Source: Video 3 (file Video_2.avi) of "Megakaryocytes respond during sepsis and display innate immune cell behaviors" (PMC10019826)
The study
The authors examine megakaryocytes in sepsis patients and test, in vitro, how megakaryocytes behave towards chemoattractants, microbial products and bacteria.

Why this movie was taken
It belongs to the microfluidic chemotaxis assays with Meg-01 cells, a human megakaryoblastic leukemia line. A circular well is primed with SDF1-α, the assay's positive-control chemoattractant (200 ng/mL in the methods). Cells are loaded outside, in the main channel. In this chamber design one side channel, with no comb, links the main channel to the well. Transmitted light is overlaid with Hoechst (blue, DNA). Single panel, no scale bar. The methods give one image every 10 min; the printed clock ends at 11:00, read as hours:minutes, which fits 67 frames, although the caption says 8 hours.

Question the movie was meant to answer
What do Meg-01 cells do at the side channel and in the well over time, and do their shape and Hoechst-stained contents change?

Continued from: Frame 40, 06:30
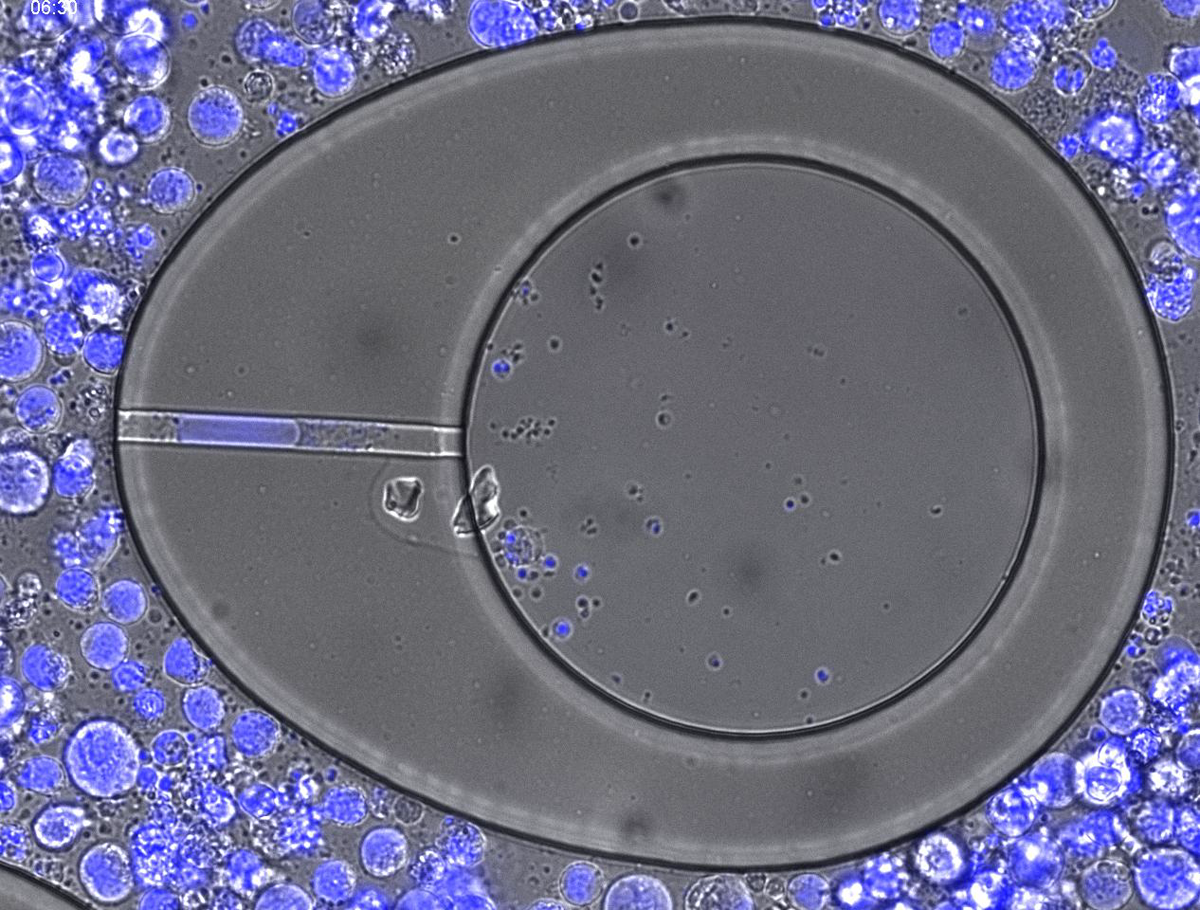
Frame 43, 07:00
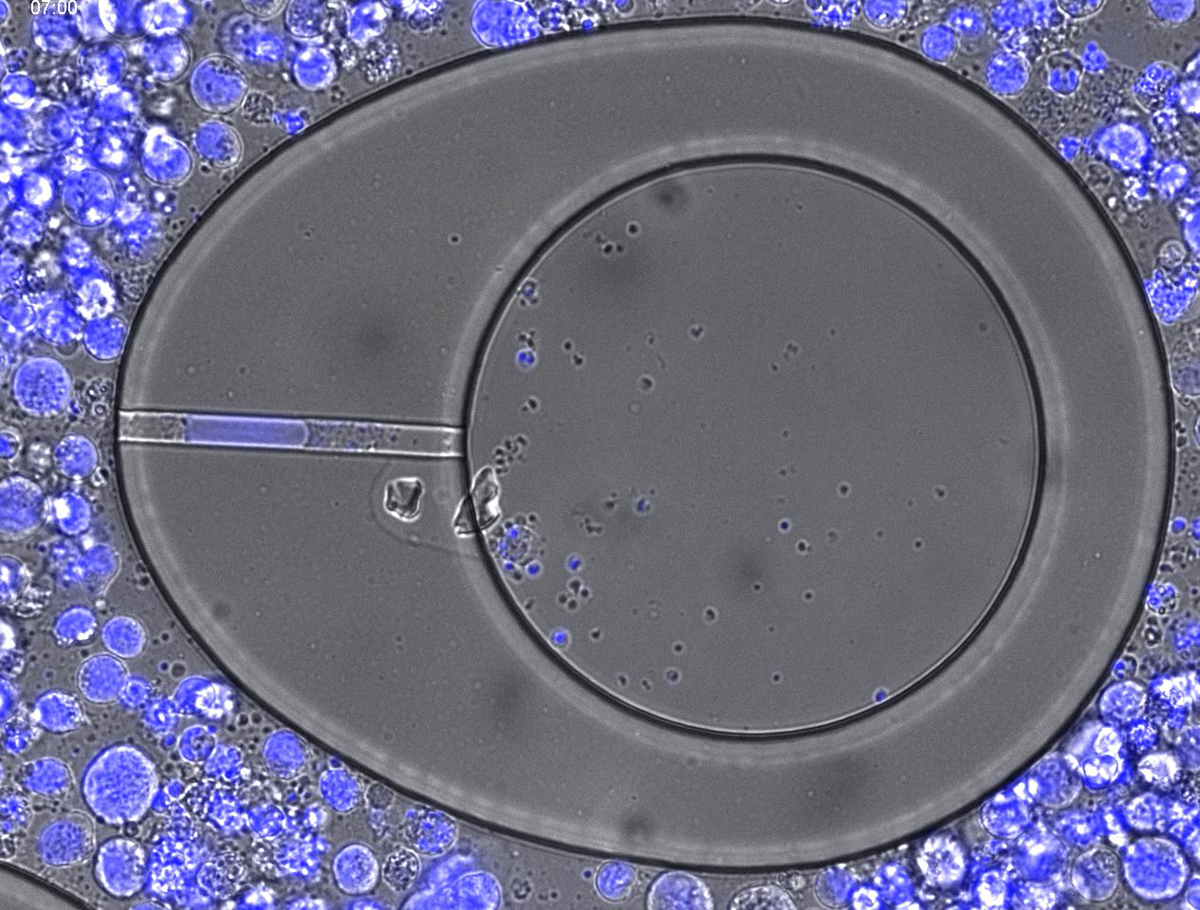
The Meg-01 cell keeps gliding through the side channel as one coherent body, and its leading edge is closing on the well. The front of the nucleus moves to about 54–55% of the passage and its rear clears the mouth by a matching distance, while the leading edge goes from 94% to 96%. Nucleus and edge have kept the same spacing since the stall, which fits a single cell whose cytoplasm precedes its nucleus. Slow pushing and adhesion-independent crawling remain equally possible. A dark particle travels at the rear edge of the nucleus, perhaps stuck to it.

Hoechst-positive granules remain scattered through the cytoplasm ahead of the nucleus and extend slightly farther forward, still behind a clear zone.

Outside, the very large cell shifts one way along the wall, briefly angular, then reverses and rounds up undivided, while the confined cell only advances. In the well, the loose granular cluster near the opening drifts back to the rim, which gives no support for strong outflow from the channel. No intact cell has reached the SDF1-α well.

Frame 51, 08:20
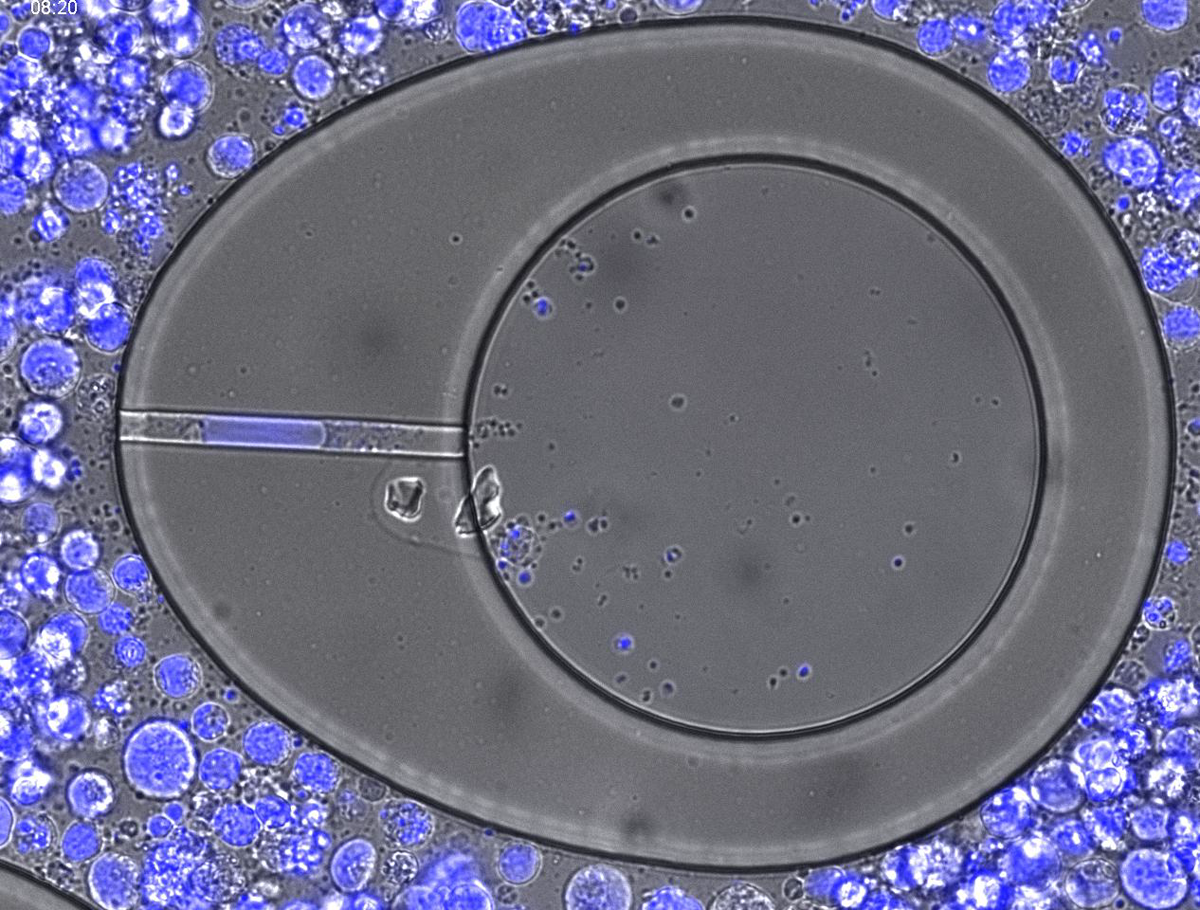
The Meg-01 cell's leading edge reaches the opening of the SDF1-α well. Its margin crosses the last few percent of the passage by about 08:00 and is then lost at the rim, so the cytoplasm ahead of the nucleus now runs to the channel's end. The nucleus creeps on behind it, from about 55% to 60% of the side channel over 80 minutes, at a nearly even rate and without lasting elongation or contraction. Granular material trails back toward the mouth; the parts nearest the nucleus move fastest, as a stretching tail would, though debris drawn in behind could look similar. With its cytoplasm included, one cell probably spans most of the passage.

Outside, a smaller cell beside the wall becomes elongated, and what is probably the same cell later tapers to a narrow tail before looking rounder. Some Meg-01 cells can therefore break symmetry, but neighbours drift too, so this is not proof of chemotaxis.

In the well, the granular cluster shifts toward the channel opening rather than away, arguing against strong outflow. Other particles head in different directions, and no intact cell arrives.

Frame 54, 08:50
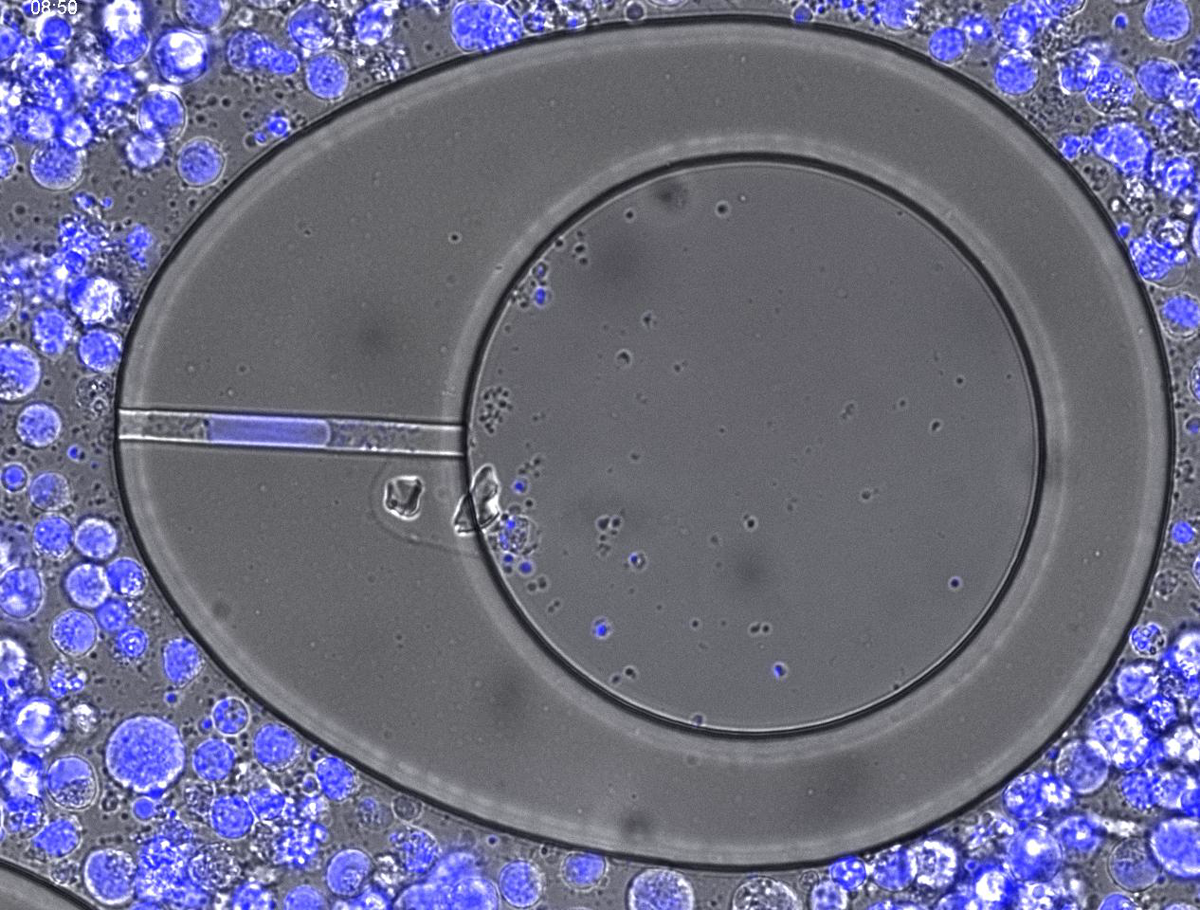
The Meg-01 cell is beginning to show at the well opening. A faint, thin bulge appears on the rim where its leading edge arrived, too slight to separate firmly from debris. Its nucleus is still creeping, but the 30-minute gain is barely more than a small step: its Hoechst-stained front edges just past 60% of the side channel and its rear follows equally, with the dark particle still at the rear edge. Nuclear length is unchanged, so there is no sign of a new squeeze. Weak traction, adhesion-independent crawling and slight pressure all remain possible.

Outside, several cells near the entrance, including the large one just beside it, drift away from the wall, and none follows into the mouth. The SDF1-α cue, if it still reaches them past the blocked channel, is not visibly recruiting another cell.

In the well, the Hoechst-poor granules that lay strung across the opening draw into a compact cluster beside it instead of being swept away, which again argues against strong outflow. They are probably particles that stick together; no intact cell arrives.

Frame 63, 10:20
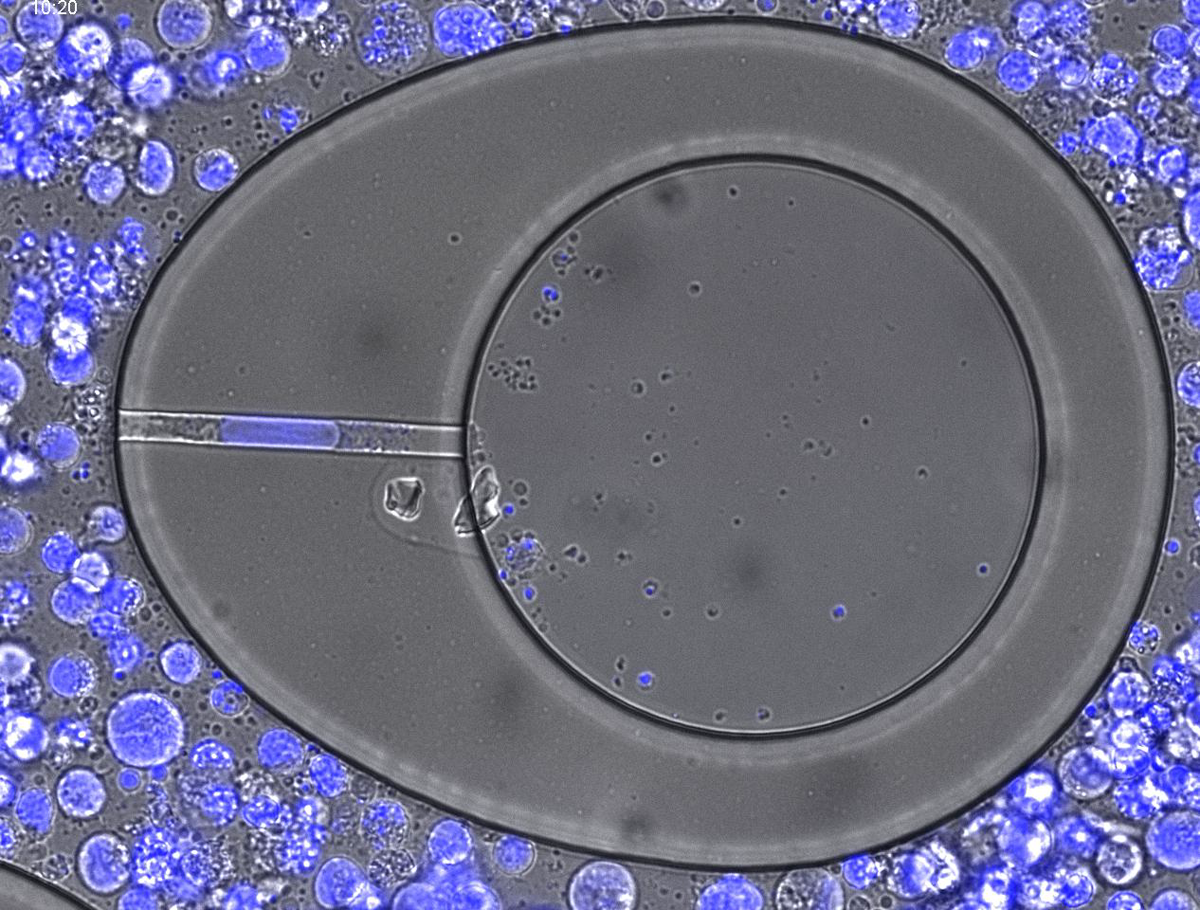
The Meg-01 cell pushes its front into the SDF1-α well while its nucleus nears a stall. A Hoechst-poor crescent grows on the rim across the channel opening, and by 10:10–10:20 a small round body and a thin, rounded outline bulge from it. It stays put as loose clusters drift off, so it is probably the cell's leading cytoplasm emerging and blebbing, possibly the start of particle budding; trapped debris is less likely.

The nucleus goes from just past 60% to about 64% of the passage, with almost all of that gain in roughly the first hour, and stays nearly constant in length. A large nucleus wedged along the walls, weakened traction or a falling pressure difference could explain the slowing. Its Hoechst signal brightens by about 15% while that of cells outside does not, perhaps through chromatin compaction or better dye access.

Outside, a chain of cells shifts toward the entrance and back without any cell entering, while one neighbour briefly becomes teardrop-shaped. The very large cell turns slightly angular, then rounds up again undivided. No intact cell has arrived in the well.

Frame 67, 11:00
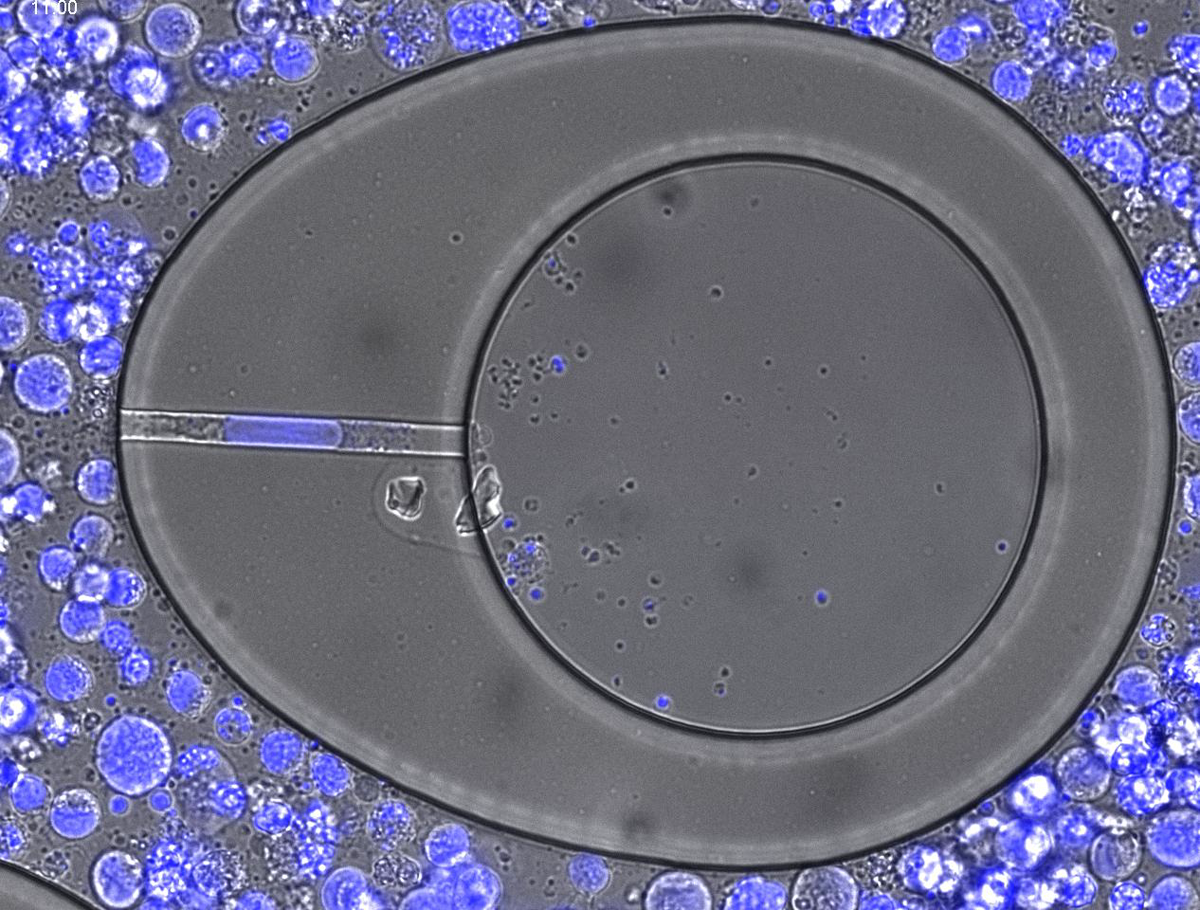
The Meg-01 cell ends the recording almost stuck, with its leading cytoplasm bulging into the SDF1-α well and its nucleus about 64% of the way along the side channel. Over these 40 minutes the nucleus shifts forward by only about 1% of the passage, barely above frame-to-frame jitter. Its length and smooth stain hold, so it shows no sign of dividing or fragmenting. At the well opening the crescent barely changes, while the thin, round, Hoechst-free bleb beside it grows until it is roughly half as wide as the channel. Membrane can thus still bulge outward where confinement ends, although the nucleus does not follow. Wall friction on that large nucleus, weak traction or a fading pressure difference could each hold it.

Outside, a cluster of cells sways together beside the wall, and a large round cell drifts closer to the entrance, but none enters. In the well, Hoechst-positive particles move in different directions, as in passive drift.

Over 11 hours, one probable Meg-01 cell came to occupy nearly the whole channel and only its front emerged. The movie alone cannot separate chemotaxis from slow pushing.

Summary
One large Meg-01 cell, a leukemic megakaryoblast, probably threads itself through the side channel toward an SDF1-α well: ruffling cytoplasm first, nucleus behind. In other work SDF1-α guides megakaryocytes through CXCR4; the movie shows entry and directed displacement, but not that guidance.

At 00:00 granular, DNA-poor cytoplasm occupies the first quarter of the passage. By 01:10 it extends to about two-thirds, with Hoechst-positive granules behind its front and the nucleus still at the mouth. The nucleus squeezes in between 01:30 and 02:40, as the crowd outside retreats. The leading edge surges to about 90% (02:00), retracts to about four-fifths by 03:00–03:10, and re-extends at 03:30.

After a stall to 04:30, nucleus and leading edge creep forward together, 42–43% of the passage apart. The edge reaches the well by about 08:00; from about 09:00 a crescent, then rounded blebs, bulge from the opening. The nucleus nearly stops at 64% (11:00). No intact cell enters the well.

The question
At the side channel, cells crowd the mouth, but probably only one enters, and its material comes to occupy nearly the whole passage. Its shape changes from a rounded body with a protrusion to a channel-wide plug with granular cytoplasm on both sides of the nucleus. The nucleus keeps a length near one-third of the passage (03:10–11:00), without division or fragmentation, and its Hoechst signal brightens by about 45% (03:30–11:00) while cells outside stay level. Separate Hoechst-positive granules lie ahead of it throughout.

In the well, only the cell's front appears. The particles already there came from an earlier Meg-01 cell, which an earlier recording of the same well shows crossing, then breaking up. They shift without a common direction. The one-cell reading rests on the order and coupled movement of the parts; without a membrane marker, two touching cells cannot be wholly excluded. Chemotaxis cannot be separated from slow pushing without a no-SDF1-α control.

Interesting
1. Front and nucleus move in opposite directions during entry (02:20–03:00), then in lockstep (04:30–07:30). I am confident of the movement; contraction followed by whole-cell creeping is my interpretation. Labelled membrane, actin and myosin, with CXCR4 blockade, actomyosin inhibitors and inert soft beads, would test it against pressure.

2. The front emerges and blebs, but the nucleus sticks. In the earlier recording a smaller cell crossed the visible half of the same channel in about half an hour, so nuclear size may set the limit. This is one comparison. Sorting cells by ploidy, or varying channel width and lamin level, would test it.

3. DNA-dye granules lie in the cytoplasm outside the nucleus. They could be DNA-bearing vesicles, mitochondrial DNA or dye in organelles, and might explain Hoechst-positive particles. Their presence is clear; their identity is not. DNase-controlled staining with lamin, mitochondrial and CD41 labels, plus a caspase reporter, would distinguish these.

